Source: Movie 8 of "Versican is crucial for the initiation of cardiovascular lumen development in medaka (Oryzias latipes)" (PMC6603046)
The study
The authors study a recessive medaka mutant from an ENU mutagenesis screen for defects in embryonic cardiovascular development. They test the role of versican, an extracellular matrix proteoglycan, in the heart and blood vessels, using the mutant and morpholino knockdown.

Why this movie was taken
It belongs to a knockdown test in a second fish, the zebrafish. Embryos were injected with an antisense morpholino against zebrafish versican-a, or with a control morpholino, and filmed live. The images are greyscale transmitted light, with no fluorescent marker. Two panels, each with one embryo, are side by side. They carry no labels and the caption mentions only versican-a morpholino injection; the left panel is probably a control and the right the versican-a morpholino embryo, but this is not stated. Embryo age, frame interval, playback speed and scale are not given, and no structures are labelled.

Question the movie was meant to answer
What are the form and beating of the heart, and the blood circulation, like in a live zebrafish embryo after versican-a morpholino injection?

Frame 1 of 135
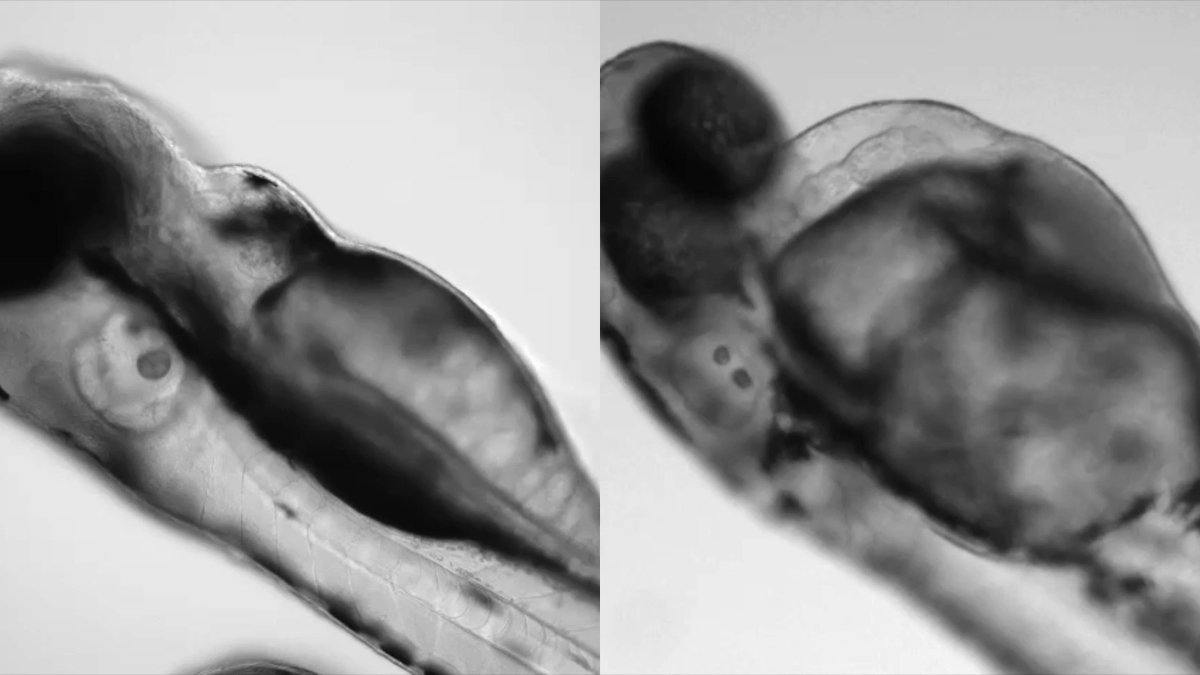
Each zebrafish embryo carries a simple heart beneath its head, just in front of the yolk. Normally, venous blood crosses the yolk into the atrium, passes to the ventricle and leaves toward the gills and body. Myocardium forms the contractile wall and endocardium the lining, with cardiac jelly between them. In other vertebrate hearts, versican binds hyaluronan in this jelly and supports chamber and valve formation. The knockdown asks whether the zebrafish heart needs versican-a to take shape and drive circulation.

The left embryo, probably the control, holds a compact heart in a snug pericardial cavity, partly hidden by pigment cells. In the right embryo, probably the morphant, fluid has distended the pericardial sac into a broad clear dome over a bulky yolk. A pale, thin-walled, elongated structure inside is probably the heart, stretched out rather than folded into two compact chambers. No dense pool of blood is evident in it. Such oedema commonly accompanies poor cardiac output, though leaky vessels or failed fluid balance could also cause it. The right ear is small and simple with two otoliths, while the left ear is larger and more elaborate, so general delay, a stage difference or morpholino toxicity may contribute. A single frame cannot establish beating or flow.

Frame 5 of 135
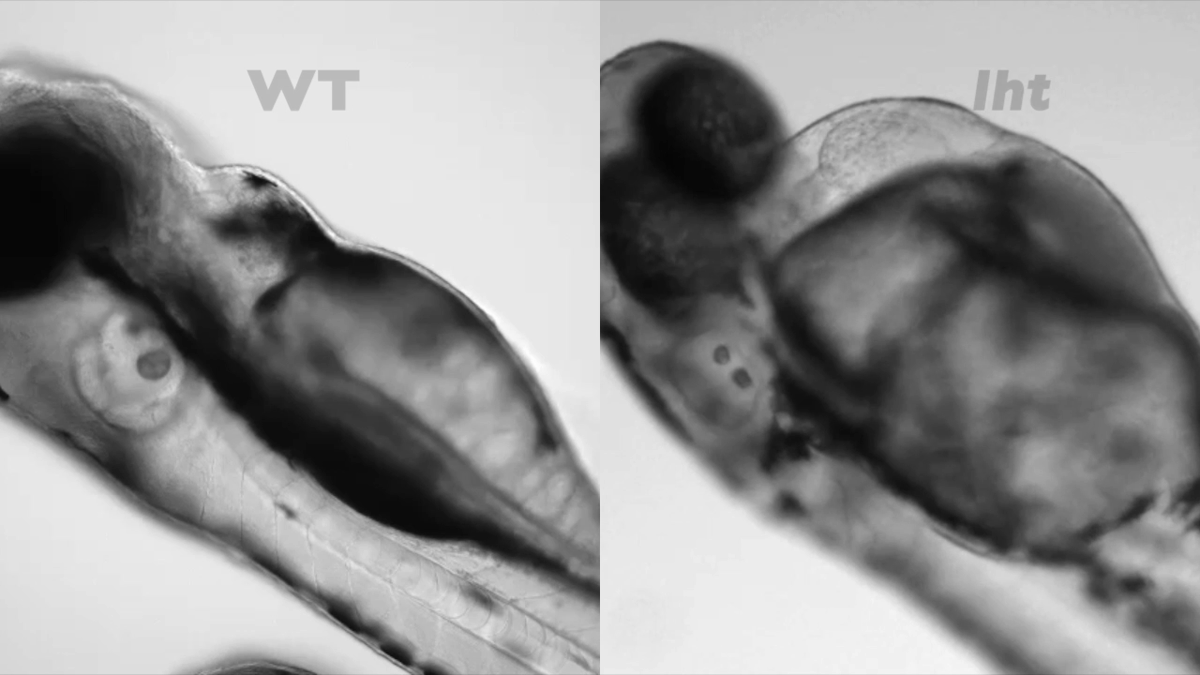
The affected heart is contractile and distensible: one chamber relaxes and fills. At first it lies collapsed with a scalloped wall, then it rounds out and widens against the pericardial cavity, with fine dark speckles filling its outline. These are probably blood cells in the lumen. The earlier elongated, empty look was therefore a contracted phase, not a fixed stretched shape. A notch joins this chamber to a smaller segment toward the head, which shrinks as the large chamber swells. The large, thin-walled, yolk-side chamber is therefore probably the atrium, and the head-side segment the ventricle, lying in line rather than folded together. Filling does not by itself show forward flow, since blood can also slosh back. Persistent oedema alongside beating would fit weak or inefficient pumping.

The left atrium, beside the yolk, stays full of granules, so the two rhythms cannot be compared yet.

The panels now carry labels, WT and lht. This confirms the left as the reference. The italic lht reads like a mutant name, yet both embryos lie free of a chorion and show no large oil droplet, which fits zebrafish better than medaka, so lht may be a loosely used label for the knockdown.

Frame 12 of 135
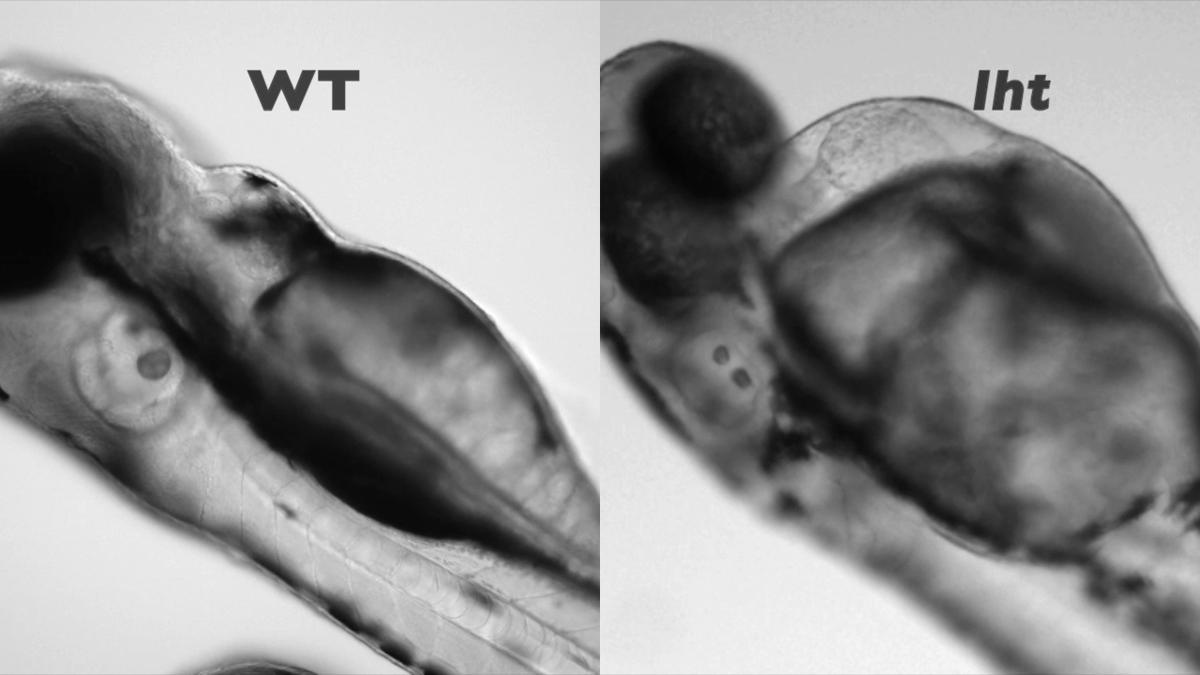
The wild-type heart completes a beat, passing blood from one chamber to the next. The atrium, between the yolk and the pigment cells, begins full of dark cells and empties by about frame 7. As it pales, a second rounded outline nearer the ventral skin, where the ventricle of a looped zebrafish heart sits, swells and becomes granular. The atrium then fills again with fine granules by the end, while the ventral chamber looks paler. This alternation is what forward pumping through two chambers should look like, although pigment hides the valve between them.

Blood also circulates beyond the heart in this embryo. In the trunk, the speckle inside two parallel vessels, probably the dorsal aorta and the cardinal vein, changes from one image to the next while the muscle beside them stays still.

The *lht* atrium stays broad and speckled for most of the interval, then its head-side wall begins to draw in, probably as contraction starts. The pericardial sac hardly changes, as expected for fluid built up over many beats. Its trunk lies out of focus, so its circulation cannot be compared.

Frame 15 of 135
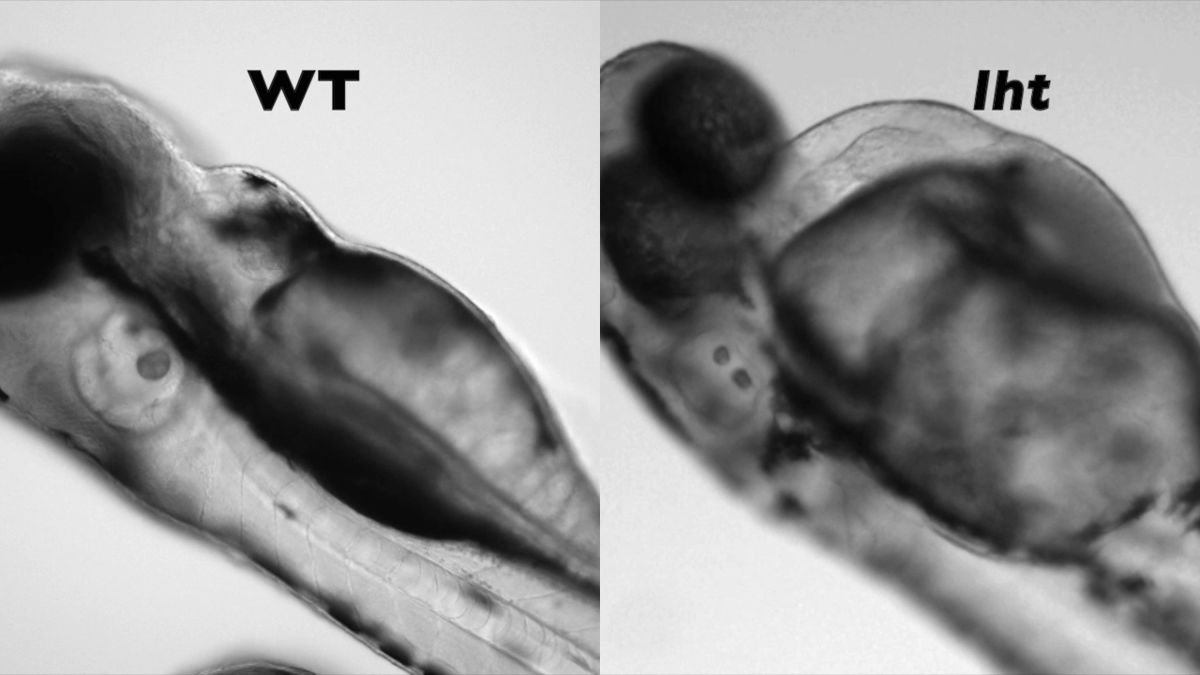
The *lht* atrium empties in one coordinated contraction, and the chamber ahead of it fills. The atrial wall first draws in slightly, keeping its high arch, then drops toward the yolk into a low, scalloped fold, and the speckled area shrinks with it. At the same step the smaller segment toward the head widens and lengthens, and the notch between the two moves toward the tail. At least some blood therefore probably passes forward into the ventricle. Excitation and contractile machinery work well enough to shorten the atrium as a whole, so the oedema does not come from a silent heart. The puckered outline is probably a thin, compliant wall buckling as its volume falls.

The atrium has returned to about its opening shape, so roughly one fill-and-empty cycle has passed, most of it spent full. Without a frame interval this gives no heart rate. No artery is seen filling, so useful output is unproven.

The wild-type atrium completes its filling: its outline beside the yolk is round and granular throughout.

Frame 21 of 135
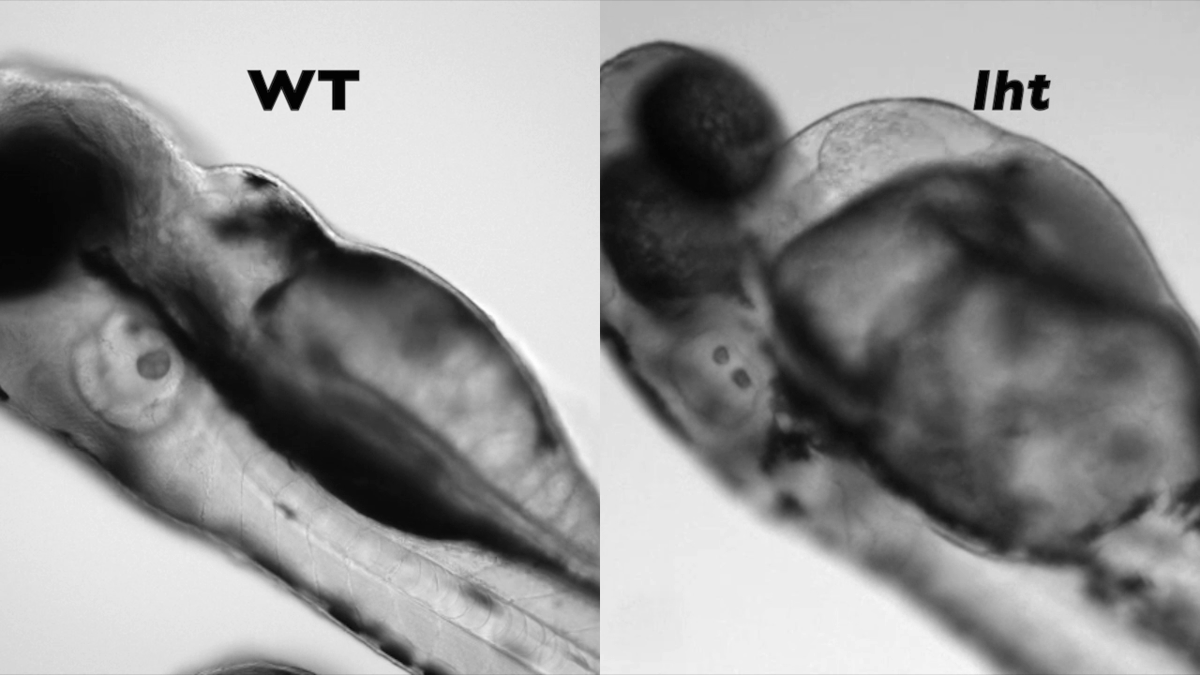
The *lht* heart passes the beat from atrium to ventricle: the head-side segment shrinks as the atrium relaxes and refills. The atrial wall first stays low, then springs outward within a few frames into a smooth, rounded bulge that widens toward the head. Over the same steps the wall of the ventricular segment sinks and its outline narrows. This order, atrial contraction followed by ventricular contraction during atrial filling, is the normal sequence, so conduction between the chambers is at least partly intact. The returning granules could come from the yolk veins, from a leak back through the junction, or both; the alternation alone cannot tell them apart. The pericardial oedema persists.

The wild-type atrium contracts early in the interval, losing its granular outline by about frame 17, and is refilling by the end. Its previous emptying was about 10 frames earlier, while the *lht* atrium took about 15 frames from one collapse to the next. Each image is held for two frames, so these timings are coarse, but the first comparison points to a slower *lht* beat.

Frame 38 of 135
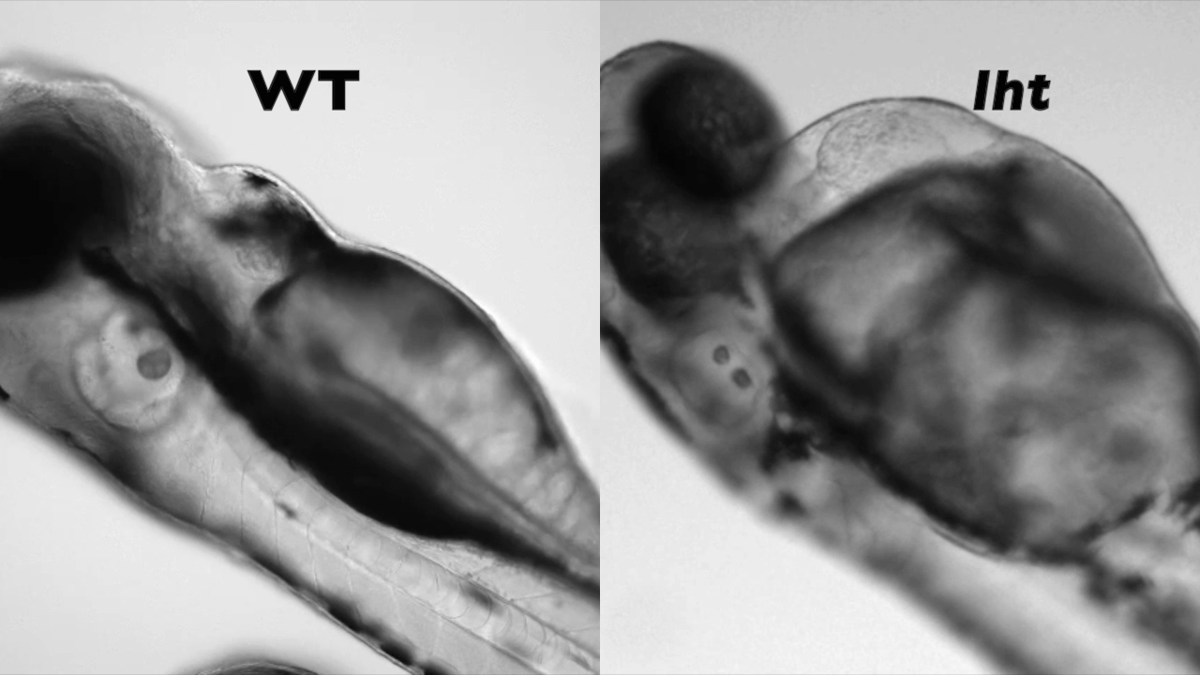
The *lht* heart completes another beat, and its roughly even spacing points to a working pacemaker. The atrium stays distended for several frames, narrows, drops to a low fold against the yolk, then springs back quickly to a broad, rounded bulge. Successive collapses come about 14 to 17 frames apart, consistent with a fairly regular rhythm, although no real rate can be derived.

The ventricular segment toward the head enlarges as the atrium collapses and shrinks again as it refills. The granules largely remain in the atrium while it first narrows and disappear from view with the full collapse, so blood probably leaves during the main stroke. They return with refilling, so the atrium does exchange blood, but the share that moves on to the body is unseen. Such a beat could coexist with poor net output and persistent oedema.

The wild-type atrium finishes filling by about frame 25, empties by about 29 and ends rounded and granular again. This emptying comes about 12 frames after the last, so its cycle averages near 11 frames.

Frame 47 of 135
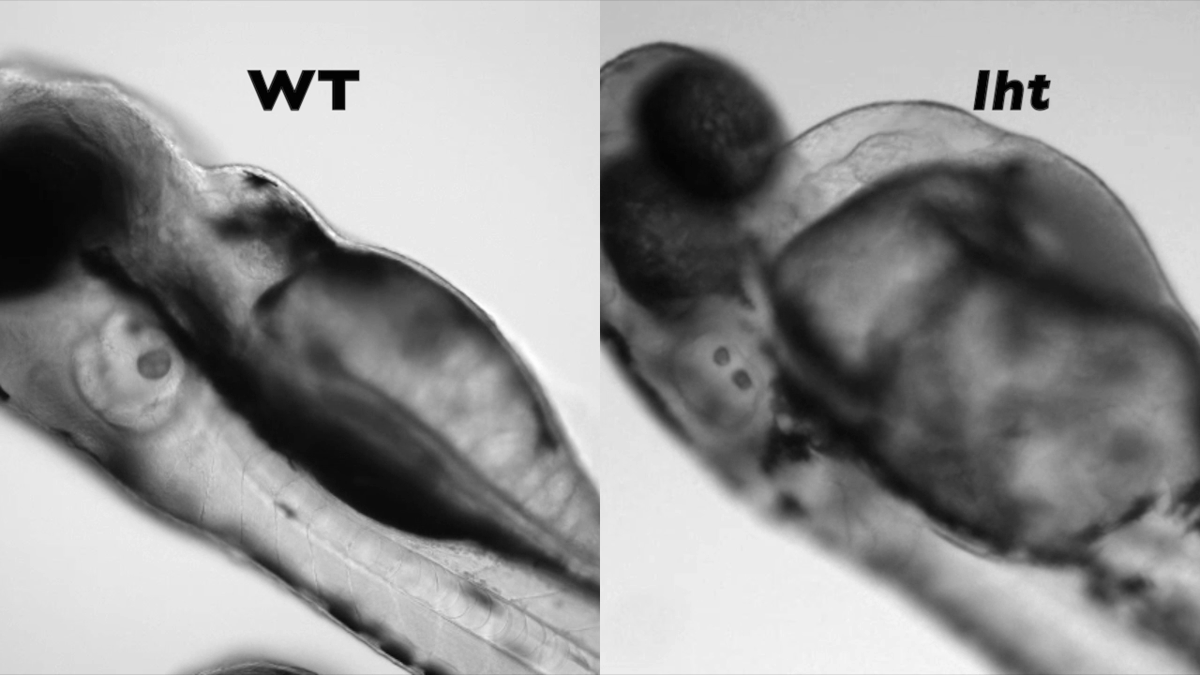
The *lht* heart enters its next systole on schedule, which supports a steady pacemaker: this collapse comes about 16 frames after the last. The atrium stays broad and rounded for the first half of the interval, with coarse granules, probably blood cells, moving in the lumen. The wall then draws in and falls within a few frames to a low, buckled fold against the yolk, losing most of the speckling. The muscle therefore still contracts fast and strongly enough to nearly flatten this chamber, while the ventricular segment toward the head widens.

The pericardial dome sinks slightly over the emptying atrium, but the embryo's outline farther tailward, over the yolk, bulges slightly outward at the same step. Fluid or yolk is therefore probably being pushed aside, and the sinking does not show that blood leaves the sac.

The wild-type atrium empties at the start of the interval and is rounded and granular again by the end. As it empties, the ventral chamber becomes more sharply outlined and granular, as a filling ventricle would.

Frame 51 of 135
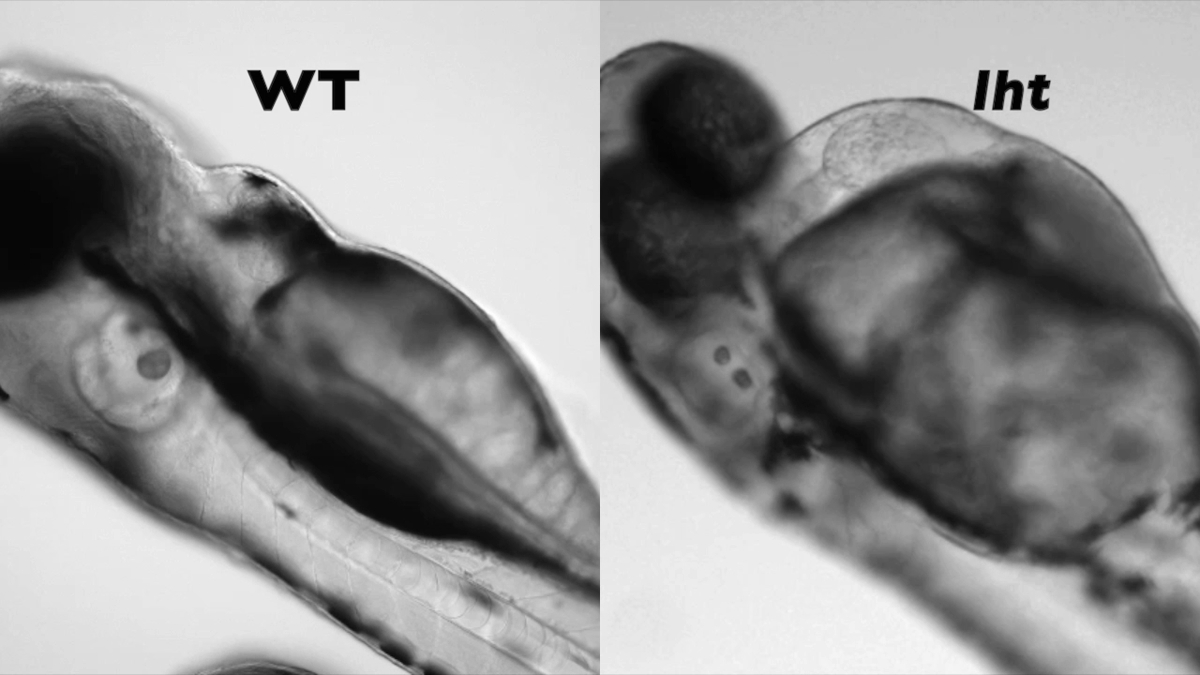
The *lht* atrium relaxes and refills while the ventricular segment ahead of it contracts. The buckled atrial fold stays low at first, then lifts into a smooth, pale dome with only fine texture. By the end it is a tense, rounded bulge packed with coarse dark granules. Blood cells becoming conspicuous after the wall begins to lift fits inflow better than simple unwrinkling, although blur during fast motion could hide cells in the moving dome.

As the atrium widens, the segment toward the head becomes narrower and darker. A ventricle contracting while its atrium fills is the normal order and does not by itself mean backflow. Some blood could still leak back through the junction, but no stream is resolved, and filling from the yolk veins is equally possible.

The pericardial dome rises slightly over the filling atrium while the outline over the yolk draws in, so the swelling atrium probably displaces fluid or tissue within the embryo.

The wild-type atrium contracts: its granules fade, and the ventral chamber beneath the skin rounds out and turns granular at the same step.

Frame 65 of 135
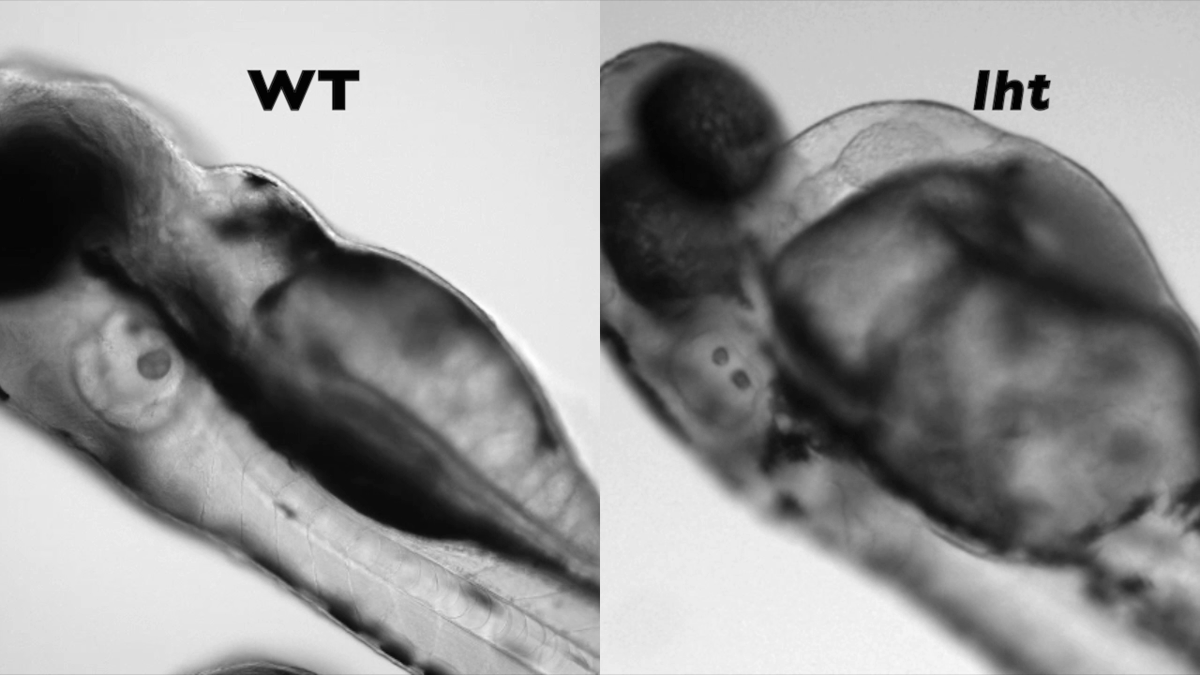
The *lht* heart completes another systole and starts to refill, keeping its rhythm: this collapse comes about 15 to 16 frames after the last. The atrial muscle stays relaxed for most of the interval, and the chamber remains a rounded bulge while its dark granules shift. Movement inside a nearly fixed outline supports blood cells drifting in the lumen rather than wall texture. The wall then falls within about three frames to a low, scalloped fold, losing most granules, and is already lifting into a pale dome by the end.

As the atrium empties, the ventricular segment toward the head clearly enlarges: its outer wall rises away from the yolk and its atrial end, pale before, fills the space left by the retreating junction. The collapsing wall therefore does more than unmask it; the segment receives volume. How much it then ejects into the arteries remains unseen.

The wild-type atrium fills to about frame 59, empties by 61, and by the end specks return along its yolk side, where venous blood would enter. Its emptyings remain about 10 to 12 frames apart.

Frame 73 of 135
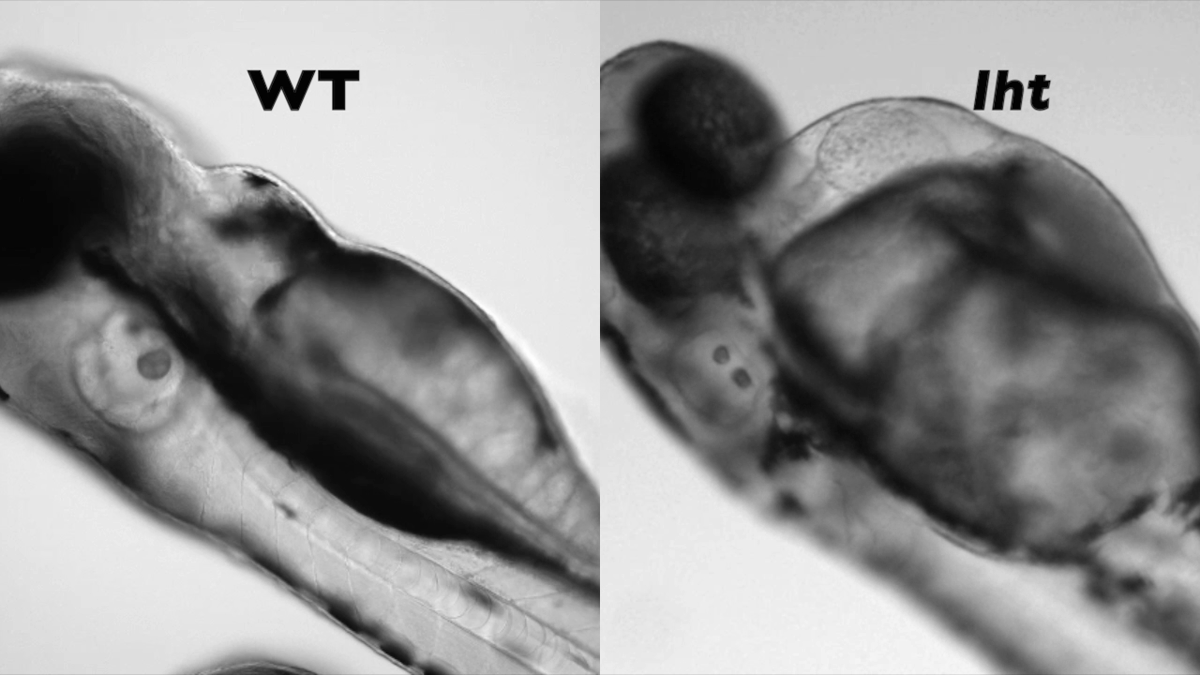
The *lht* atrium finishes its diastolic refill and then holds its volume, so filling is brief and followed by a long relaxed pause. It starts as a pale dome with few distinct cells. Within about two or three frames it bulges toward the head and packs with coarse dark granules, then stays broad for the rest of the interval.

The ventricular segment toward the head narrows and darkens as the atrium swells, so it is probably contracting. The granules are densest in the head-side and middle parts of the atrium both during filling and through the pause, so their position does not show where blood enters. Venous inflow, leak from the ventricle or both would fit. The pericardial dome rises slightly over the atrium while the outline over the yolk draws in, as in the previous filling.

The wild-type atrium finishes filling, round and granular at about frame 69, then pales and empties by the end. It has thus filled and emptied while the *lht* atrium has only filled and waited.

